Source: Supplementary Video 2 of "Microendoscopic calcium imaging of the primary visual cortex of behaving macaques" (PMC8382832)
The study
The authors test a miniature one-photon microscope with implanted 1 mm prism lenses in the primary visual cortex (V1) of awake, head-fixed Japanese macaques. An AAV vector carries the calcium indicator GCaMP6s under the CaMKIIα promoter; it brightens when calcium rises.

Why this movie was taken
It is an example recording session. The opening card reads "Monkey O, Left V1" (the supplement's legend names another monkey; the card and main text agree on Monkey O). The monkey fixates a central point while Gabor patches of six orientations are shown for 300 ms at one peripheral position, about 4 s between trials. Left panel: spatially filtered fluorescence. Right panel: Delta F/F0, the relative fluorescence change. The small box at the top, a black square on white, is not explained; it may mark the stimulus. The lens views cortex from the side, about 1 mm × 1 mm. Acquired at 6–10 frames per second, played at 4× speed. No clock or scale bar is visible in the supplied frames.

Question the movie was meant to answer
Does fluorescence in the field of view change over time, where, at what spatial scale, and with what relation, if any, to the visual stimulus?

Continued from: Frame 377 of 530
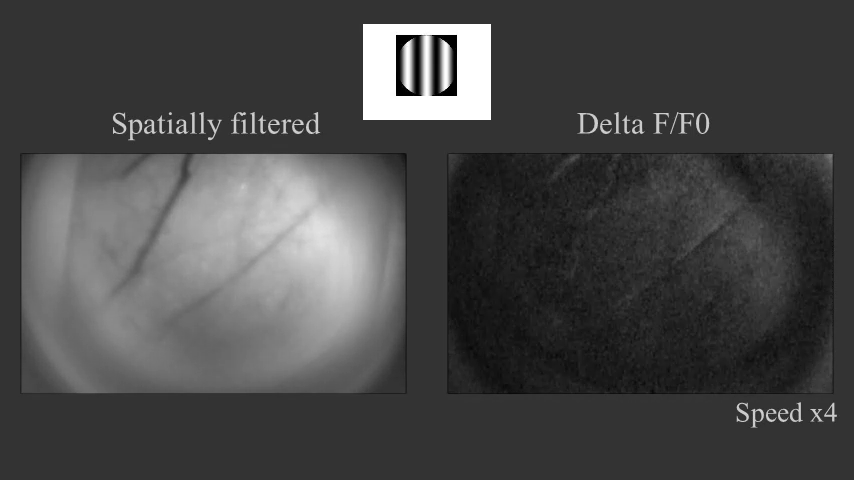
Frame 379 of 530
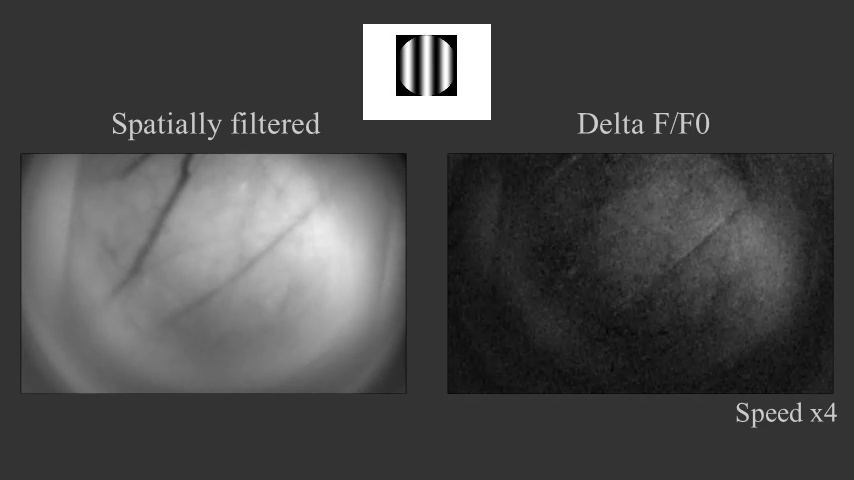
V1 answers the repeated vertical grating while it is still displayed. Delta F/F0 jumps on both sides of the thinner vessel in the first frame and climbs further in the second, about 0.2-0.3 s in all if every acquired frame is kept. Between the vessels the rise matches the first vertical trial in pace and size, so the drive to these neurons looks repeatable; beyond the thinner vessel it is about twice as large as before, so the far population's response varies even with the same grating. From other work, visual spikes reach macaque V1 within several tens of milliseconds, so the more gradual climb probably reflects calcium accumulating and binding GCaMP6s as firing continues.

The two sides rise together at this frame rate, too coarse to show whether one cortical depth or neighbouring group leads. The thinner vessel keeps a similar bright-and-dark pair while the tissue around it brightens, so a new sideways shift is a poor explanation for the rise. The corners dim and the opposite rim arc brightens again, so shared optical or correction effects remain. No soma stands out.

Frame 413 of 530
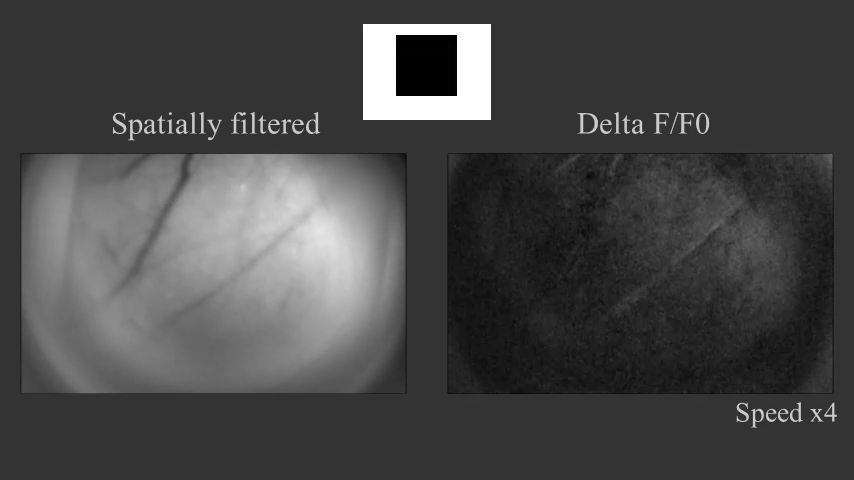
V1 runs another response cycle: the vertical-grating signal fades, then the population rises again with a steep oblique grating. Delta F/F0 has already dropped sharply within six frames, about 0.6-1 s if every acquired frame is kept, then sinks more slowly to a weak residue on both sides of the thinner vessel. The fast part fits GCaMP6s clearing calcium after a brief volley; weak continued firing or a baseline offset may maintain the residue.

With the oblique grating on, the same territory brightens again over about three frames, and it is dimmer, though not back to baseline, by the end. This rise is about three-quarters the size of the vertical one. The earlier trial with this same orientation was also on the weak side, so fewer of the pooled neurons may prefer it. The gap since the last grating is also the shortest so far, only 28 frames, so the population may still be adapted.

The thicker vessel's bright streaks grow in the quiet and weaken with the response, so shared optical or correction effects persist. Again no soma stands out.

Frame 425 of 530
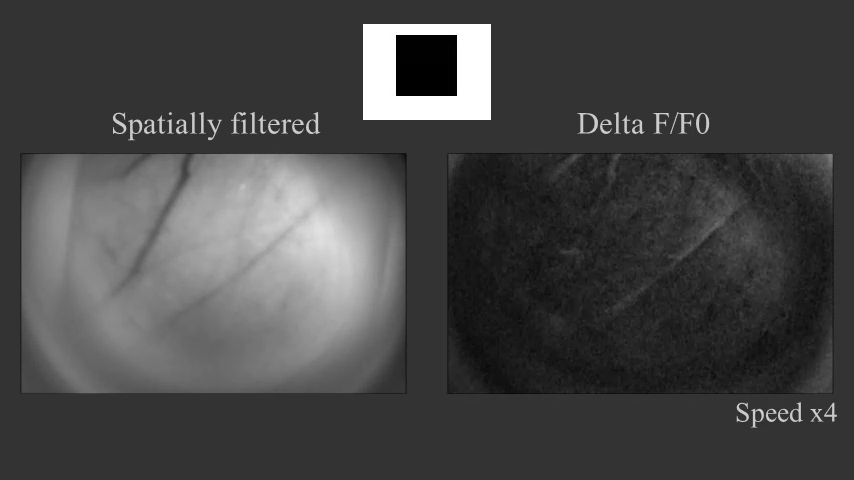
V1 quiets again after the steep oblique grating, with nothing displayed. The population signal holds roughly level at first, then Delta F/F0 sinks gently and nearly levels off, all within about 1.2-2 s if every acquired frame is kept. The brief hold suggests some firing continued after the grating, because GCaMP6s should already be losing calcium if the volley had simply ended; a small baseline change could look similar.

The tissue between the vessels and the far side of the thinner vessel lose their signal together and by similar amounts, while a residue stays around that vessel's shallower-looking end. Earlier trials had one side or the other outlast its neighbour, so the even fading here again suggests that local firing differs from trial to trial.

As the population quiets, the thicker vessel's edges brighten and a small loop appears briefly at its end. The loop joins the vessel outline and changes shape within two frames, so displacement or a focus shift explains it better than a firing soma.

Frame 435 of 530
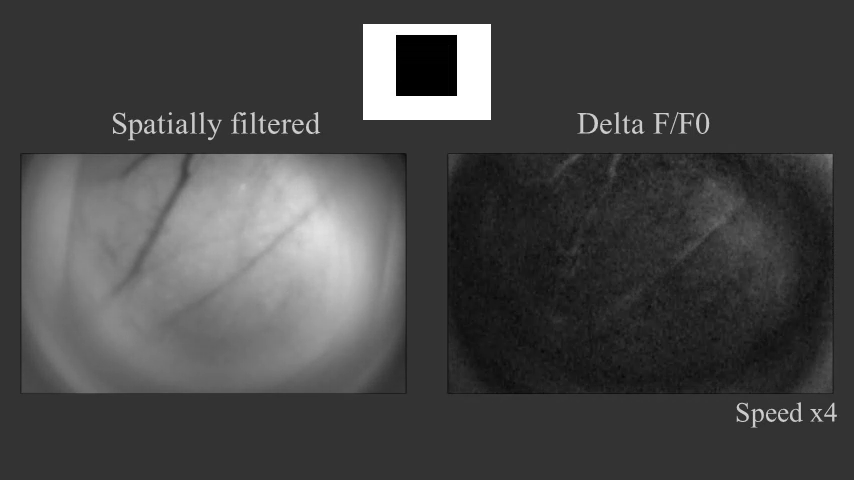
V1 stays in its quiet phase with nothing displayed, but the weak signal around the thinner vessel's shallower-looking end does not fade further. If anything, Delta F/F0 there rises slightly, on both sides of the vessel, over about 1-1.7 s if every acquired frame is kept. GCaMP6s simply clearing calcium from the last volley should dim this tissue, so a little ongoing firing among its pyramidal neurons and neuropil probably sustains it. Spontaneous activity, eye movements or anticipation of the next trial could supply that drive, though a slow baseline drift could look the same.

The tissue nearer the thicker vessel stays close to background, so any activity is confined to one part of the field. The thinner vessel's bright line weakens along its deeper-looking stretch while the nearby patch holds, which argues against displacement alone setting the patch's brightness. The thicker vessel's streaks come and go without a matching change in the tissue, as expected of small movements, and no soma stands out.

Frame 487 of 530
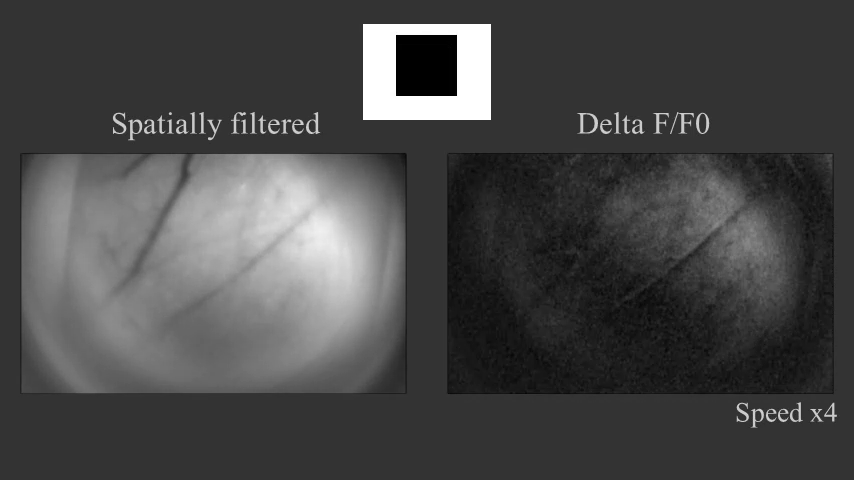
V1 passes through two active phases, each driven by a grating. A shallow oblique grating appears early in the interval, and Delta F/F0 jumps within three to four frames, about 0.3–0.7 s if every acquired frame is kept, on both sides of the thinner vessel, in one of the strongest responses so far. The signal between the vessels dips, then climbs again with nothing displayed to a second peak about 1.5–2.3 s after onset, while the far side stays on a high plateau. Only then does it fall to a weak residue. As after some earlier gratings, these neurons probably fired a second time.

A third horizontal grating then raises the same tissue while it is on. The signal peaks, dips slightly after the grating goes, and is back at its peak as the interval ends. GCaMP6s should be declining by then after one brief volley, so these pyramidal neurons probably kept firing or fired again, perhaps through recurrent or feedback drive.

A rounded patch between the vessels recurs, much as in the second horizontal trial. This strengthens the case for a repeatable local response, but other orientations raise this tissue too, so tuning remains unproven. The thicker vessel's streaks fade and the rim arc brightens again, so shared optical or correction effects persist. No soma stands out.

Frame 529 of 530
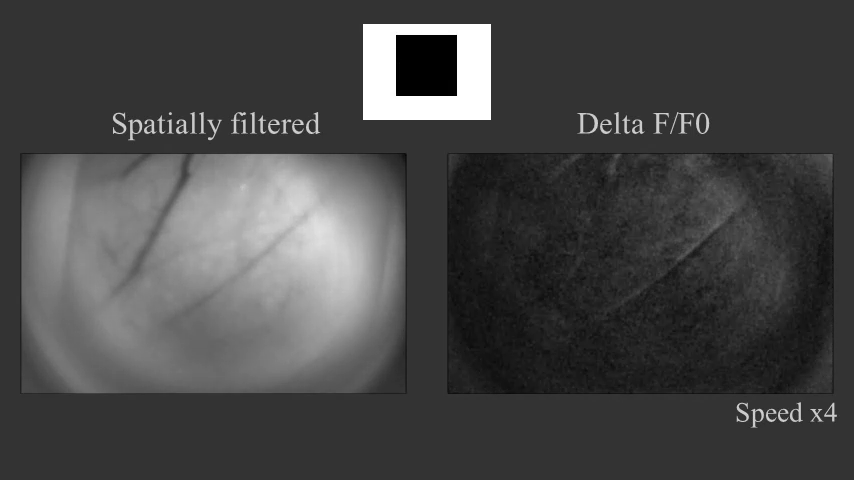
V1 quiets after the third horizontal grating, fires once more for an oblique one, and nears rest as the movie ends. Delta F/F0 falls within about 1–1.7 s, if every acquired frame is kept, then holds low; the tissue between the vessels fades more completely than the far side of the thinner vessel. When the oblique grating appears, both territories start to rise in its third frame and are bright before it goes. The far side peaks at once and loses half its gain within about another half-second, while the tissue between the vessels holds a plateau for about a second longer. The order of fading has therefore reversed from one trial to the next within the same tissue, which suggests that local firing outlasts the stimulus by different amounts. Both sides are nearly at rest in the last frames, as GCaMP6s clears.

The thinner vessel barely moves while the signal rises; its bright line strengthens afterwards and persists as the signal falls, so that displacement does not explain the response. The opposite rim arc still brightens with it.

Across the session, a rise after every grating, spread over hundreds of micrometres, supports visually driven population activity. Blurred neuropil and shared optical effects leave orientation tuning unresolved and single somata only tentatively seen.

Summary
Excitatory neurons in macaque V1 receive visual input relayed through the thalamus. When they fire, calcium enters, binds GCaMP6s and raises Delta F/F0. Tissue first appears near frame 31 with a broad signal that wanes by frame 65, perhaps the tail of a response that began before the clip. Fourteen gratings follow, 28–40 frames apart, cycling in order through six orientations. Every one is followed by a rise that starts in its second or third frame and is near its peak within about three to five frames in most trials; a few reach their maximum slightly later. The signal then dims over one to four seconds, often with a second hump. By frame 529 the tissue is near rest. The grating marker lasts five frames, about 0.5–0.8 s at 6–10 frames per second and longer than the stated 300 ms, so response delays are uncertain.

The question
Fluorescence clearly changes over time, mainly between the vessels and beyond the thinner one, in a diffuse patch roughly 400–500 µm across. The relation to the stimulus is strong: the fourteen largest upward jumps between the vessels are exactly the fourteen gratings, including the one near frame 138. The thinner vessel shows no shift locked to grating onset, and the rise is quick, so movement and blood flow are poor main explanations. Activity without a grating also occurs, in second humps (near frames 149, 293 and 456) and in a separate rise near frames 326–331. All six orientations raise similar territory, and with two or three trials each no reliable tuning emerges; in other work, widefield GCaMP signals in macaque V1 gave orientation maps after averaging repeats and band-pass filtering [PMC4956408]. Only about five compact spots near 20 µm, seen briefly near frames 82, 118, 180, 286 and 295, are candidate somata, and the one near frame 180 lies beside a vessel. The paper's other two movies, shown in the same way, contain many distinct spots whose brightness fluctuates, so the diffuse signal is a feature of this field, perhaps from dense out-of-focus neuropil.

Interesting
First, neurons often seem to fire again after the grating has gone. The clearest case is between the vessels near frame 293, where the signal regains nearly its evoked height while tissue beyond the thinner vessel shows little rebound. Spontaneous firing, feedback or an eye movement could cause this. I am fairly sure it is neural there, less so near frame 223, when the thinner vessel jumps. Gaze tracking and blank trials would test it.

Second, how long the signal lasts, and which side of the thinner vessel dims first, vary between trials: the far side lasts longer after the gratings near frames 105 and 136, the middle after those near 245, 276, 343 and 509. The two vertical trials gave equal rises between the vessels but a twofold difference beyond. Brain state or local recurrent firing may differ. Repeated identical gratings with pupil tracking and simultaneous electrode recording would help.

Third, the corners darken almost exactly as the tissue responds, and the thicker vessel also dips. The same opposition appears in the movie from the other monkey, so I favour the spatial filter's subtraction for the corners; for the vessel, blood absorption could add. Analysis of unfiltered data, with imaging at a calcium-insensitive wavelength, would separate them.

